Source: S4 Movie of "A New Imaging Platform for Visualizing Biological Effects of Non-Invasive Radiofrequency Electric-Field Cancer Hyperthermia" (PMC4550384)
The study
The authors fit a portable radiofrequency (RF) generator (13.56 MHz, up to 200 W) to a confocal intravital microscope, and film surgically exposed 4T1 mouse mammary tumors in living, anaesthetised nude mice while the RF field heats the tissue.

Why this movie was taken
It follows a fluorescent tracer in the live tumor during RF exposure. The mouse received albumin-Alexa Fluor 647 (blue) by retro-orbital injection; the tracer is used to contrast blood vessels and to follow where albumin goes. Single panel, blue channel only; the tumor cells' own red fluorescence (tdTomato) is not shown here, but the caption says the tumor is the dark, roughly circular area. RF exposure lasted about 5 min (4.5 min in the text) and was to be turned off when the tumor reached 41°C. The video was edited to reduce jitter from breathing. No clock or scale bar is printed; the frame interval is not given.

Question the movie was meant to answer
Does the distribution of the albumin tracer in and around the tumor change during RF exposure, and if so, when and where?

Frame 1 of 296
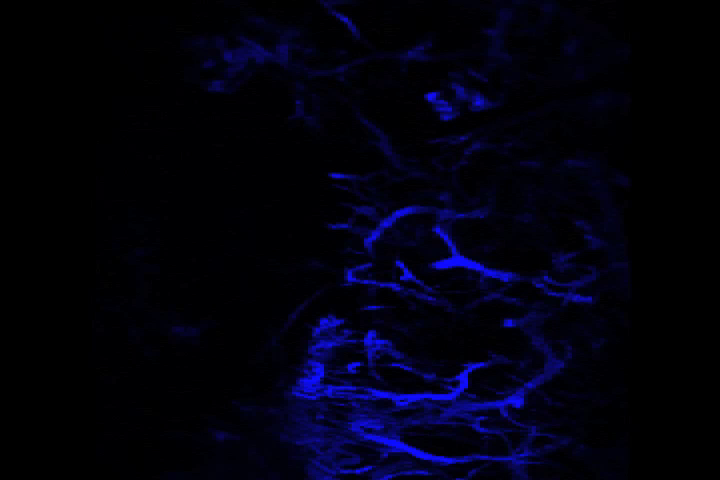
Albumin-Alexa 647 is still held mostly inside blood vessels, so this frame gives a vascular baseline for a living 4T1 mammary tumor and its surroundings. Albumin is a large plasma protein that crosses healthy endothelium slowly. Tumor vessels are typically tortuous, unevenly perfused and leaky, but high interstitial pressure and poor drainage can still limit how far albumin penetrates. Here the tracer outlines sharp, branching vessels, with a few wide trunks feeding or draining finer, curved branches, and the spaces between them are almost empty. Diffuse signal among the densely packed vessels at one edge, and a few bright patches, could be early leakage, but could equally be capillaries too fine or too deep to resolve.

The large dark area beside the network is the tumor: the companion recording of this field shows tdTomato-labelled cells filling it from the larger bright patch down to the crowded vessels. Almost no tracer is visible inside it, which could mean poor perfusion, little extravasation or tumor vessels lying outside the focal plane.

RF heating will probe this barrier. Mild hyperthermia is known from other work to permeabilize tumor vessels and change their blood flow [PMC3928046]. Greater perfusion should brighten or widen vessels, whereas leakage should spread a haze outside their walls. One frame cannot show whether either has begun.

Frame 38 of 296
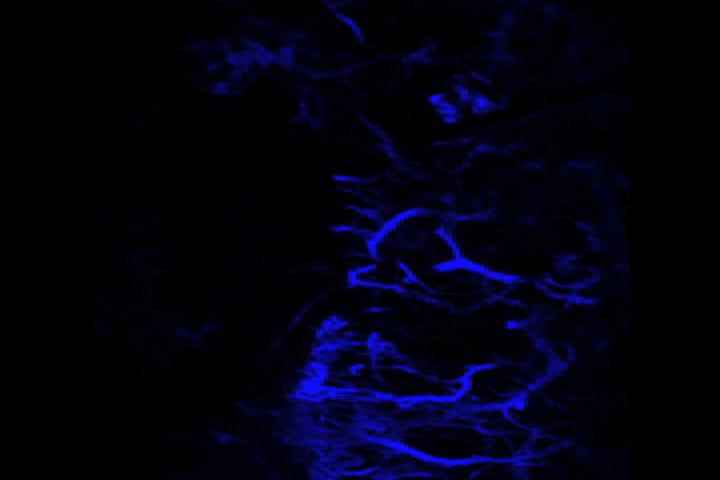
The vessels still hold most of the albumin, so over this interval the endothelial barrier shows no clear failure. The same trunks and branch points persist at nearly the same width, and the spaces between them stay dark, which argues against marked dilation, vessel collapse or widespread leakage so far.

The only hint of change is modest: the curved vessel in the middle of the network, the two bright clusters at its far end and the tangled cluster at the tumor's edge look slightly brighter, and signal among the crowded vessels beside the tangled cluster is smoother and a little hazier. More tracer-filled plasma arriving, or early seepage from fine vessels, could do this. However, breathing or warming may have shifted the tissue in depth, and a focus change explains the haze equally well.

The tumor itself gains no clear tracer: albumin is not visibly entering it yet, and no perfused vessel has come into view within it.

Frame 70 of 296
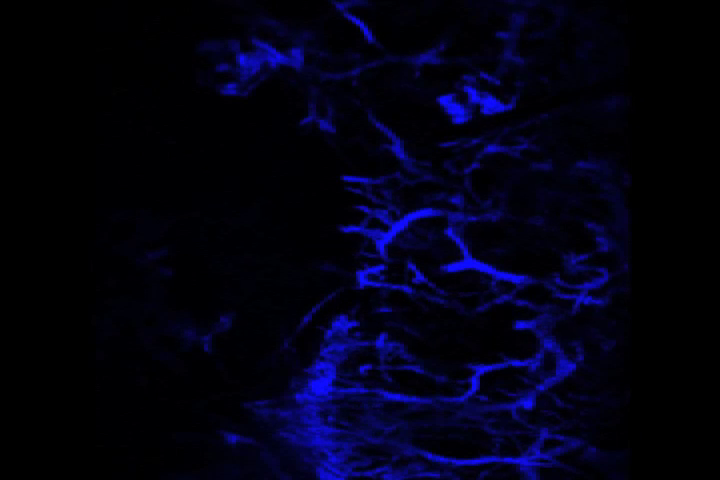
The tumor and its surroundings have probably shifted in depth, while their vessels keep albumin largely contained. The stepped vessel now appears continuous with the wide vessel beside it. This link lengthens over many frames, is complete by about three-fifths of the interval and then dims a little, as an inclined vessel rising through the focal plane would; progressive filling of a previously empty segment remains possible. Both bright clusters at the far end of the network brighten by more than half and sharpen, whereas parts of the long trunks near the crowded vessels fade. Opposite changes like these fit tissue moving through the focal plane, perhaps by breathing or heat-driven swelling, better than a general rise in plasma tracer. Tumor-cell tdTomato, which cannot leak or flow, brightens over the same period in the companion recording, which supports movement.

Main trunks keep nearly the same width and most gaps stay dark, so neither strong dilation nor broad leakage is evident. The haze beside the tangled cluster has become denser along the tumor's edge, making it the best candidate for seepage, though out-of-focus capillaries could produce it too. Within the tumor, only small branched structures become clearer; the tissue around them shows almost no albumin.

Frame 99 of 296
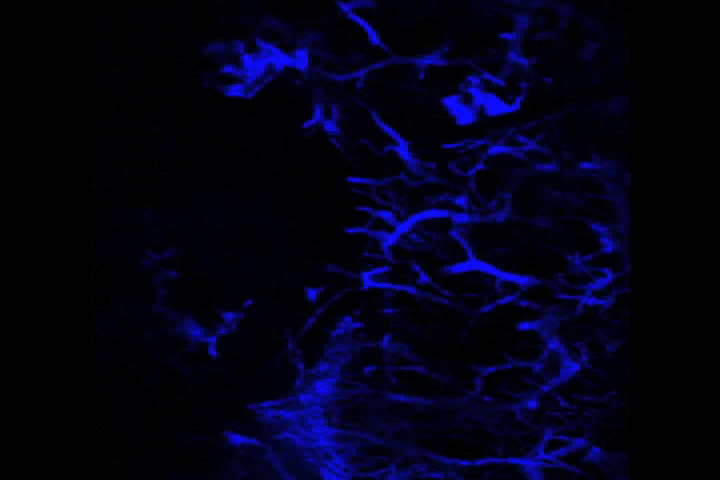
Albumin is still mostly inside vessels, and the tissue probably keeps moving slowly in depth, perhaps tilting as it warms. The stepped vessel and the long trunk joined to it fade gradually without retracting or releasing a surrounding cloud, while vessels at the far end of the network brighten and fine connections between them become visible. Vessels leaving focus on one side as others enter it would explain this pairing. Redistributed flow, with heated vessels gaining plasma at others' expense, could contribute, but the main curved and forked vessels barely change width.

The haze weakens beside the tangled cluster, yet it strengthens by about half farther along the tumor's lower margin, where streaks show within it. Seepage there stays possible, but a field that slides sideways as its source fades looks more like another set of fine vessels nearing focus. Within the tumor, the branched structures brighten steadily and extend into a broken curve, and a small bright spot emerges near the arched vessel. Their compact shapes suggest tumor vessels, newly in focus or better perfused. A very faint, even signal also appears between them, a few percent of vessel brightness. Because tumor-cell tdTomato rises too in the companion recording, shared focus explains it at least as well as leaked albumin.

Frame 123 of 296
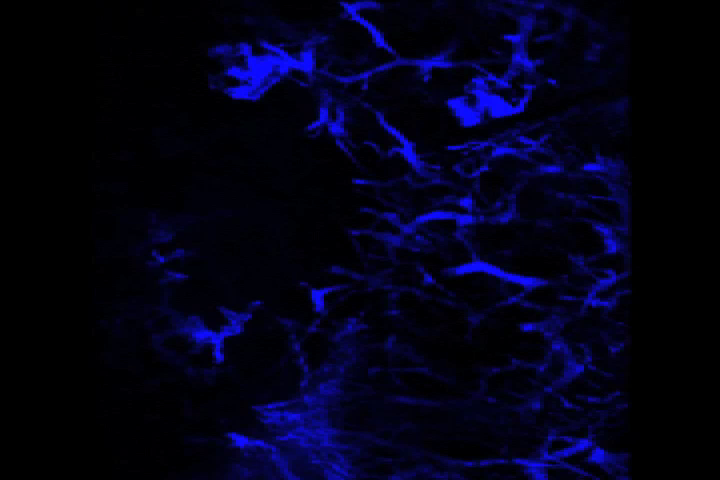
The vessels still keep albumin inside, but those between the tumor and the forked vessel drop out of view in sequence. The stepped vessel fades first, then the long trunk joined to it, and finally the limb of the curved vessel nearest the tumor, while the forked vessel stays bright. No cloud forms where they fade, so spilled tracer does not explain the loss. A tilted tissue surface sliding through the focal plane would produce this sweep. Reduced flow in heated vessels is possible, but flowing plasma rarely empties a vessel piecemeal while its neighbour stays full.

Meanwhile, the small spot near the arched vessel grows into a short branched vessel, and the branched structures within the tumor join into a clearer, brighter Y. A faint halo beside that Y could be early leakage or out-of-focus vessel. The two bright clusters beyond the tumor also keep brightening, and so does tumor-cell tdTomato in the companion recording, so the tumor side of the field is probably moving into focus as the network side leaves it.

The crowded vessels by the tangled cluster dim further, but haze at the tumor's lower margin grows a little, so seepage is not excluded there. Between tumor vessels the signal remains very faint.

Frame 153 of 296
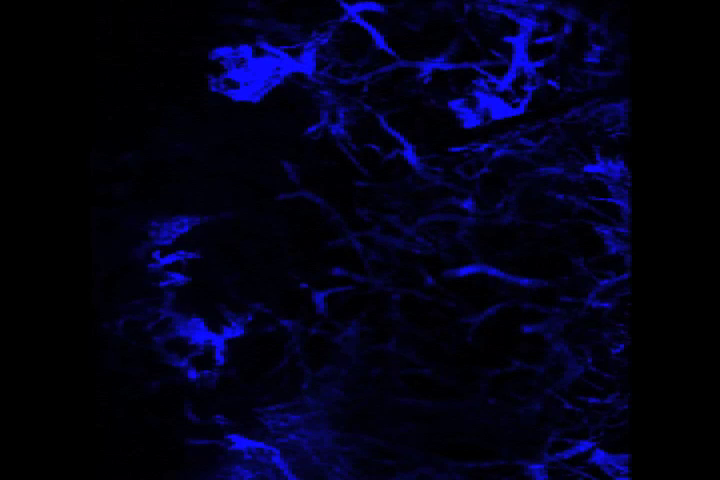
Albumin-filled vessels are building up within the tumor, while the tissue between them stays almost empty. A faint forked vessel gradually emerges in the tumor's network-facing part; near its opposite side, short branches more than double in brightness and a broad patch grows beside them. With the Y, these partly enclose a roughly round dark region, but it is not the tumor's outline: in the companion recording tdTomato-labelled cells extend well beyond it on all sides, so these are vessels in, or lying over, the tumor.

The Y gains a looped lower branch where there had been only a faint halo, so I now favor vessels over leakage for much of that halo. The broad patch is less certain: dense capillaries or local seepage could both produce it.

Meanwhile, the curved vessel fades almost completely, the forked vessel dims and narrows, and the crowded vessels weaken further. Continued movement in depth probably explains much of this exchange, since tumor-cell tdTomato also brightens, though by less than the albumin. Heating may also be increasing flow in tumor vessels: the large bright cluster fills in and a wide trunk farther away brightens too. Neither cause is settled.

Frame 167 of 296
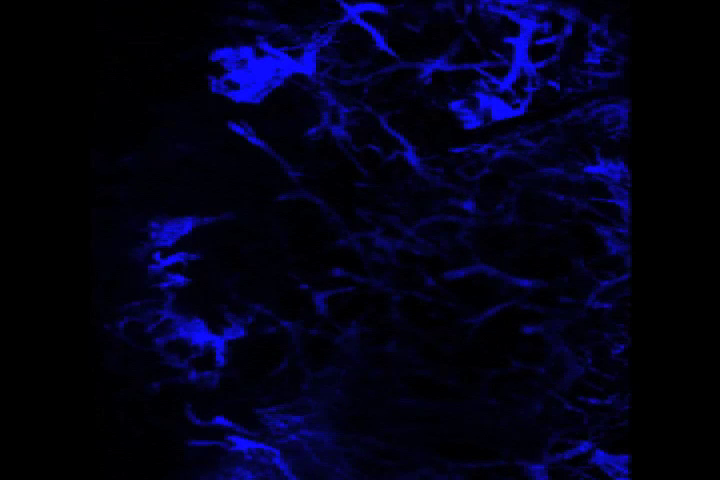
A vessel filled with albumin is coming into view across the tumor's upper part, pointing toward the large bright cluster. What I called the upper prong of the faint forked vessel now looks like part of this longer, nearly straight vessel. It lengthens steadily at the end nearest the cluster, keeps a narrow width and sheds no cloud, so leakage is unlikely. An advancing perfusion front is possible, but the newest end becomes brightest while the older part stays dimmer, which fits an inclined vessel sliding through the focal plane better. Growth of a new sprout would take hours to days, far too long for this heating session.

The broad patch brightens without spreading through the tumor, and a small branch below the Y fills in beside the wide vessel there. Meanwhile, the forked vessel dims by about a third. Tumor-cell tdTomato stays level in the companion recording, so the tumor as a whole is not gaining focus now; a local tilt or a real change in flow could both explain the new vessel. Haze at the lower margin holds nearly steady, and tissue between the tumor vessels still carries only a very faint signal.

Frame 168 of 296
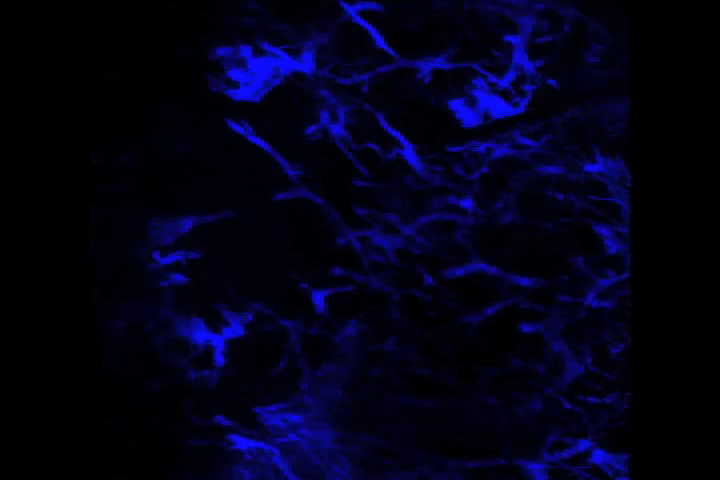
The tissue has most likely jumped in depth, perhaps with a breath or at a cut in the edited video, because albumin signal is redistributed across the whole field within one frame, the largest single-frame change so far. The broad patch and the loops on the Y's outer side dim, while the small forked vessel at the tumor's network-facing edge and the fan of streaks at the lower margin brighten. Farther away, both bright clusters change and the wide trunk near the second one fades. Tumor-cell tdTomato drops by about a tenth in the same step in the companion recording. That protein is fixed inside the cells, so a shift in depth explains both signals better than a change in flow.

Haze returns abruptly beside the streaks and spreads up the margin facing the network. Because it comes with the shift, out-of-focus vessels or albumin already in the tissue at another depth are likelier than sudden leakage; only persistence and steady growth would favor new seepage. Vessel widths hold, and tissue between the tumor vessels still shows only a very faint signal.

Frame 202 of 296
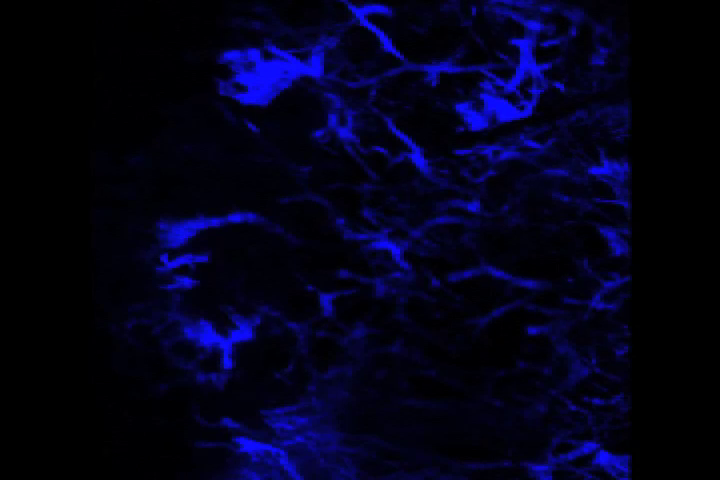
The tumor swaps one albumin-filled vessel for another. The straight vessel pointing toward the large bright cluster fades early in the interval, leaving a short bright remnant, without a surrounding cloud. The broad patch meanwhile brightens and extends steadily into a narrow arch that curves toward the network. I now read much of that patch as a vessel rather than seepage. The arch runs across the middle of the tdTomato-labelled tumor seen in the companion recording, so it is a vessel in or over the tumor rather than one tracing its margin.

Stalled flow alone would leave labeled plasma inside the fading vessel, so it would have to collapse, empty or leave the focal plane. Continued tissue movement best explains the exchange, and tumor-cell tdTomato partly recovers its brightness meanwhile. Heat-driven rerouting into the arch remains possible.

The haze that had spread up the margin facing the network thins again, failing the persistence test for new seepage; leaked albumin normally clears slowly through lymph. Haze among the lower streaks persists without growing. Tissue between the tumor vessels still carries only a faint signal.

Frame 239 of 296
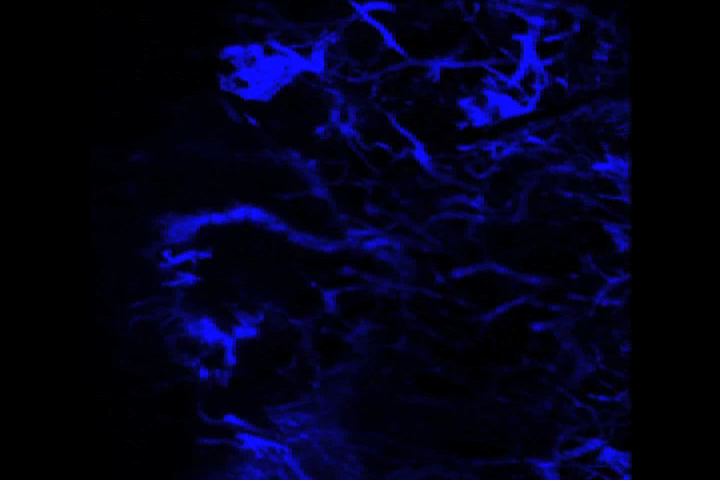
The arch across the tumor now appears as one continuous albumin-filled vessel. It runs on past the tumor's edge to reach the crowded small vessels of the network, so it may be a feeding or draining trunk for the tumor. Its far end brightens progressively in the first half of the interval, then the vessel holds nearly steady.

The middle of the arch looks about a third wider than before. Heat-driven dilation or newly recruited flow could do this, but so could the focal plane reaching the vessel's broadest section. The signal there is also near its maximum, which exaggerates width, and the outer end does not widen. Continued tissue movement gains support because a second, fainter vessel emerges between the arch and the large bright cluster over the same period, while a thin vessel nearby and a bright branch near the junction fade. Tumor-cell tdTomato stays level in the companion recording, however, so added flow through the arch is not excluded.

The arch's soft edge does not spread into a growing cloud. A faint haze lies between the tumor vessels, far dimmer than the vessels, and deeper vessels out of focus could supply it as well as leaked albumin.

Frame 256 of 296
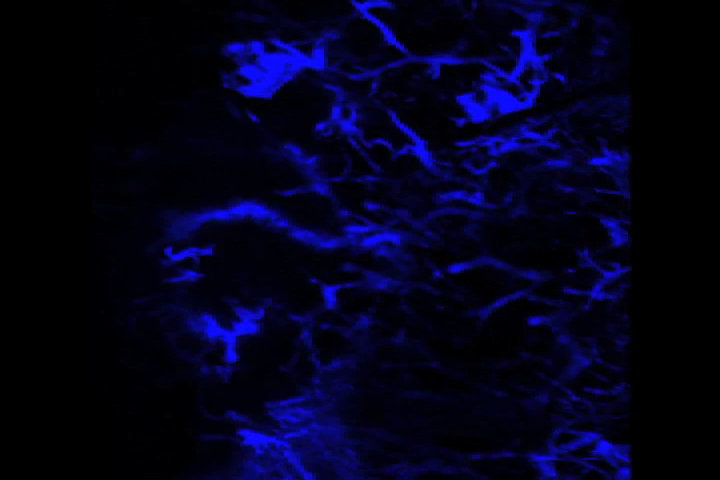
The albumin stays within vessels, while the tissue probably continues to move, now sideways as well as in depth. The arch across the tumor keeps nearly its middle width, so it shows no sign of constriction, while its outer end fades and its inner end brightens. Tissue tilting through the focal plane would shift signal along the vessel this way; plasma redistributing within it is less likely to leave one end dim.

Other losses gather on the tumor's outer side and beyond: the Y's lower loop and outer edge dim, as does the larger bright cluster. Toward the network, the vessels where the arch ends and fine vessels below the second bright cluster gradually sharpen. Tumor-cell tdTomato drops by about a tenth in the companion recording, so the tumor is probably starting to leave focus as the network re-enters it. Whether this follows cooling or RF switch-off cannot be told, because the movie does not show when RF stops.

Haze persists beside the lower streaks without clear spread, and the tissue between the tumor vessels keeps only a faint haze.

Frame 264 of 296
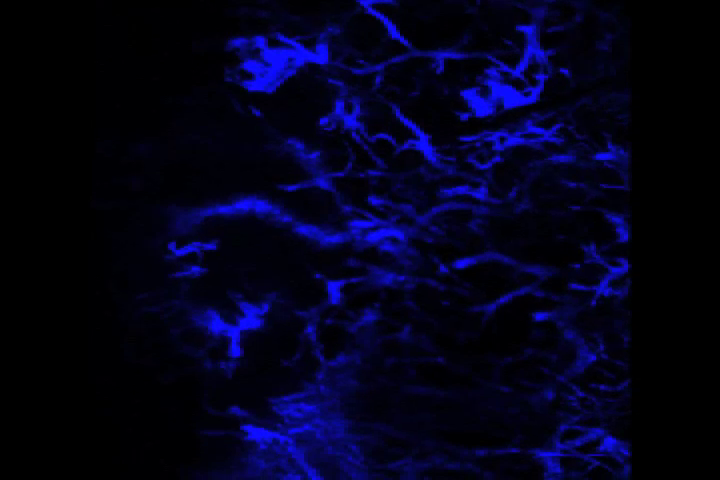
The vascular barrier still holds albumin, and little changes over this short interval. The arch keeps its path; its middle is slightly thinner and its outer end dimmer, which fits a vessel leaving focus and gives no firm sign of constriction.

Small gradual changes extend the existing trend. Fine curved vessels between the arch and the second bright cluster become slightly more distinct, while the Y and the lower of the short branches in the tumor's outer part weaken. The tumor and the network also slide together by about one percent of the field, toward the end with the bright clusters. Breathing would carry tissue back and forth, but this slide keeps one direction and continues the previous interval's, so slow displacement is likelier, perhaps as heated tissue relaxes or the stage is adjusted. Tumor-cell tdTomato falls further in the companion recording, which supports movement over altered flow.

Haze beside the lower streaks neither spreads nor clears, so it could be deeper vessels or albumin that left the vessels earlier. The tissue between the tumor vessels shows no new albumin.

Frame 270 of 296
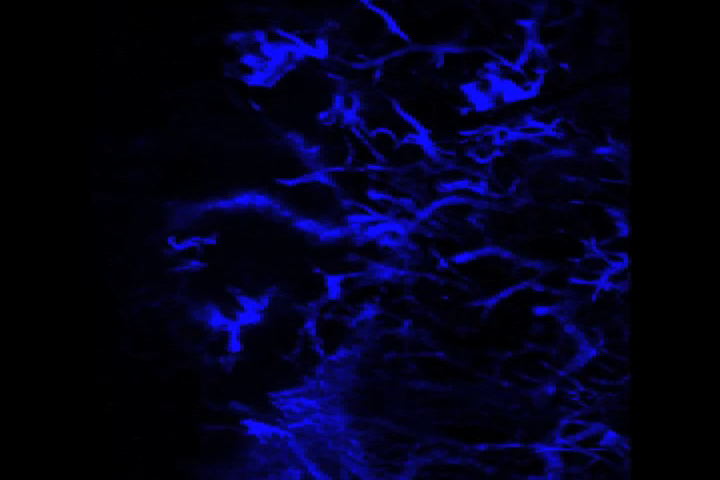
The vessels still hold their albumin, and fine vessels at the inner end of the arch continue to come into view. The thin vessel just above the arch brightens steadily into a longer, nearly continuous line reaching into the network. The curved vessel beyond the arch's inner end sharpens and now seems to meet the crowded small vessels there, which supports the arch being part of a connected feeding or draining route for the tumor, although overlap at different depths could mimic a junction.

In the tumor's outer part the Y's outer arm and the short branches thin and dim, and the large bright cluster loses some of its fill. Tumor-cell tdTomato dims too, and the tissue slides again toward the cluster end by about another percent of the field. This pairing fits tissue moving through the focal plane, with local rerouting of flow possible.

Haze beside the lower streaks looks slightly denser toward the network-facing margin, but it is streaked and the change is small, so deeper vessels explain it as well as seepage. The tissue between the tumor vessels gains no clear albumin.

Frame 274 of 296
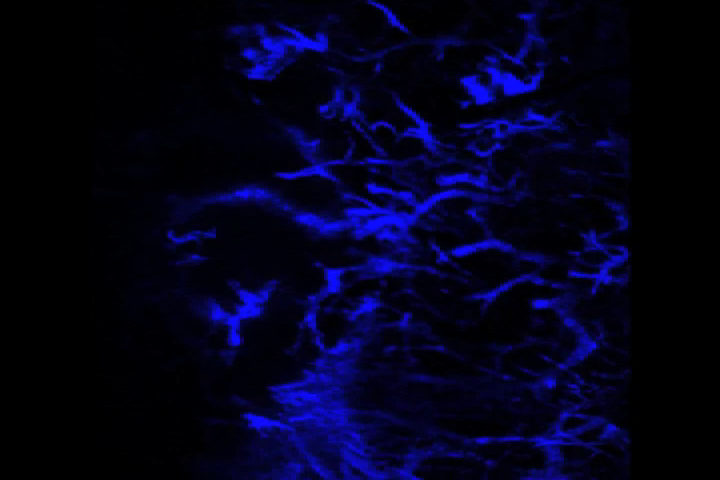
The tumor and its surroundings keep moving through the focal plane, while their vessels still hold most of the albumin. Where the arch's inner end meets the network, the crowded vessels fill in and the curved vessel beyond now joins them without an obvious gap, strengthening the case for one connected route, though overlap in depth remains possible. Beside the tumor, the short bright vessel facing the network links to the looping vessel below it. Meanwhile, both bright clusters, the thin vessel between them and the short branches in the tumor's outer part weaken. Tumor-cell tdTomato drops by almost a fifth in the companion recording and the tissue slides on in the same direction, so movement explains this exchange better than vessel tone or flow.

The haze changes place rather than simply growing: it weakens at the tumor's lower margin and strengthens toward the network, where streaks brighten within it. Vessels nearing focus are likelier than seepage, which should accumulate where it began. The tissue between the tumor vessels still shows only a faint haze.

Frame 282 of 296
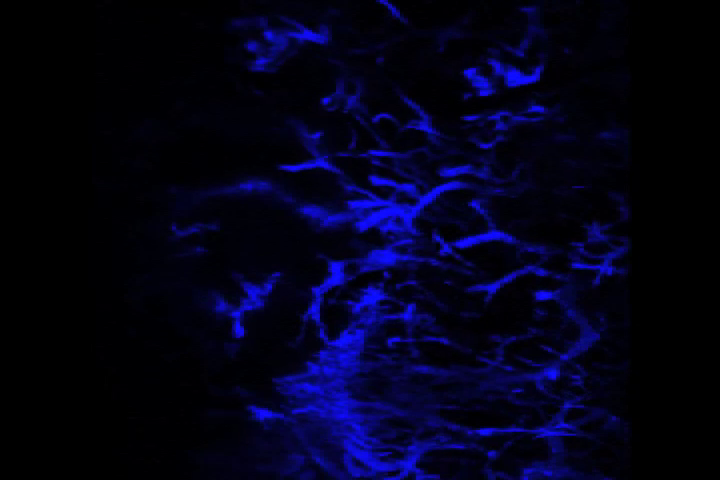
Vessels that had been lost from the network come back into view while those in the tumor recede, so their earlier disappearance was probably loss of focus rather than closure. The stepped vessel's region and the long trunk beside the crowded vessels brighten by more than half, and the small upright vessel with the hook beside it, seen at the start, is recognizable again. The looping vessel at the tumor's network-facing side brightens into a nearly unbroken line. Meanwhile the arch, the Y, both bright clusters and tumor-cell tdTomato all weaken as the tissue keeps sliding the same way. Where the arch meets the network, its inner end dims as the crowded vessels separate into distinct strands, so the continuous route I favored is less secure.

The haze fades further at the tumor's lower margin and strengthens among curved streaks in the network, as fine vessels crossing the focal plane would do. Leaked albumin would more likely spread as a smooth cloud. Tumor-cell tdTomato is now back near its starting brightness, yet the tumor shows more albumin than it did then, mostly in vessels, with a faint haze between. That leaves a real gain possible, but a different slice of tumor is probably in view.

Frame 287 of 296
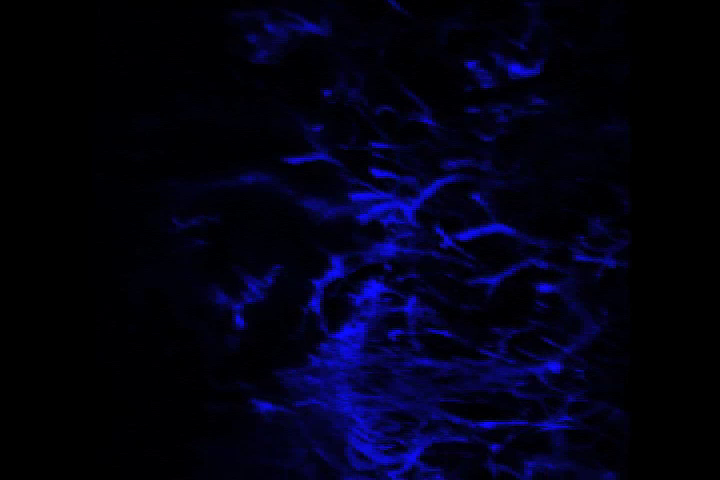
The albumin signal weakens across the tumor and the far end of the network without spilling into nearby tissue, so a continuing shift of the tissue in depth remains the likeliest cause. The arch, the Y, both bright clusters and the fine vessels between them fade gradually along unchanged paths, while the forked vessel in the network stays bright, the short branch beside it becomes clearer and the stepped vessel's region keeps brightening. Clearance of albumin from plasma should dim every vessel together, and in similar RF experiments its vascular signal stayed stable for at least 800 seconds [PMC4927593]. Reduced perfusion could contribute in the fading vessels, but slowed flow alone would leave labeled plasma in place. Tumor-cell tdTomato falls by a quarter as well, which no change in blood flow would do directly.

The lower-margin haze fades beside the tumor but strengthens faintly between streaks deeper in the network. Its brightest part therefore keeps moving away from the tumor rather than into it. Seepage among the network's fine vessels is still possible, though deeper vessels nearing focus would look similar. The faint haze between the tumor vessels weakens along with them.

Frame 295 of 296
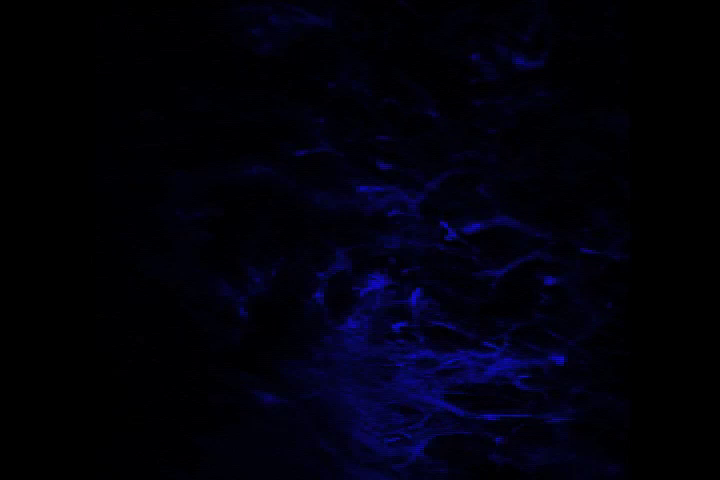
The albumin signal falls over most of the field, too fast for a change in the blood's tracer content. Clearance takes hours, and stalled flow would leave labeled plasma in the vessels. The loss is neither steady nor uniform. Until the last step, the stepped vessel and its neighbours deep in the network become distinct and grow brighter than they were at the start, while the arch, the Y and the clusters fade. A vessel that fades and later regains its path and brightness was probably out of focus in between. Tumor-cell tdTomato falls to about half its starting level in the companion recording, so the tumor itself is leaving focus.

In the last step alone most vessels dim together, perhaps with a breath, although an intensity change at the end of the edited video could contribute. The forked vessel dims without clearly constricting.

The lower-margin haze weakens beside the tumor, but with so much out of focus neither its loss nor the dark tumor tissue can be used to judge leakage.

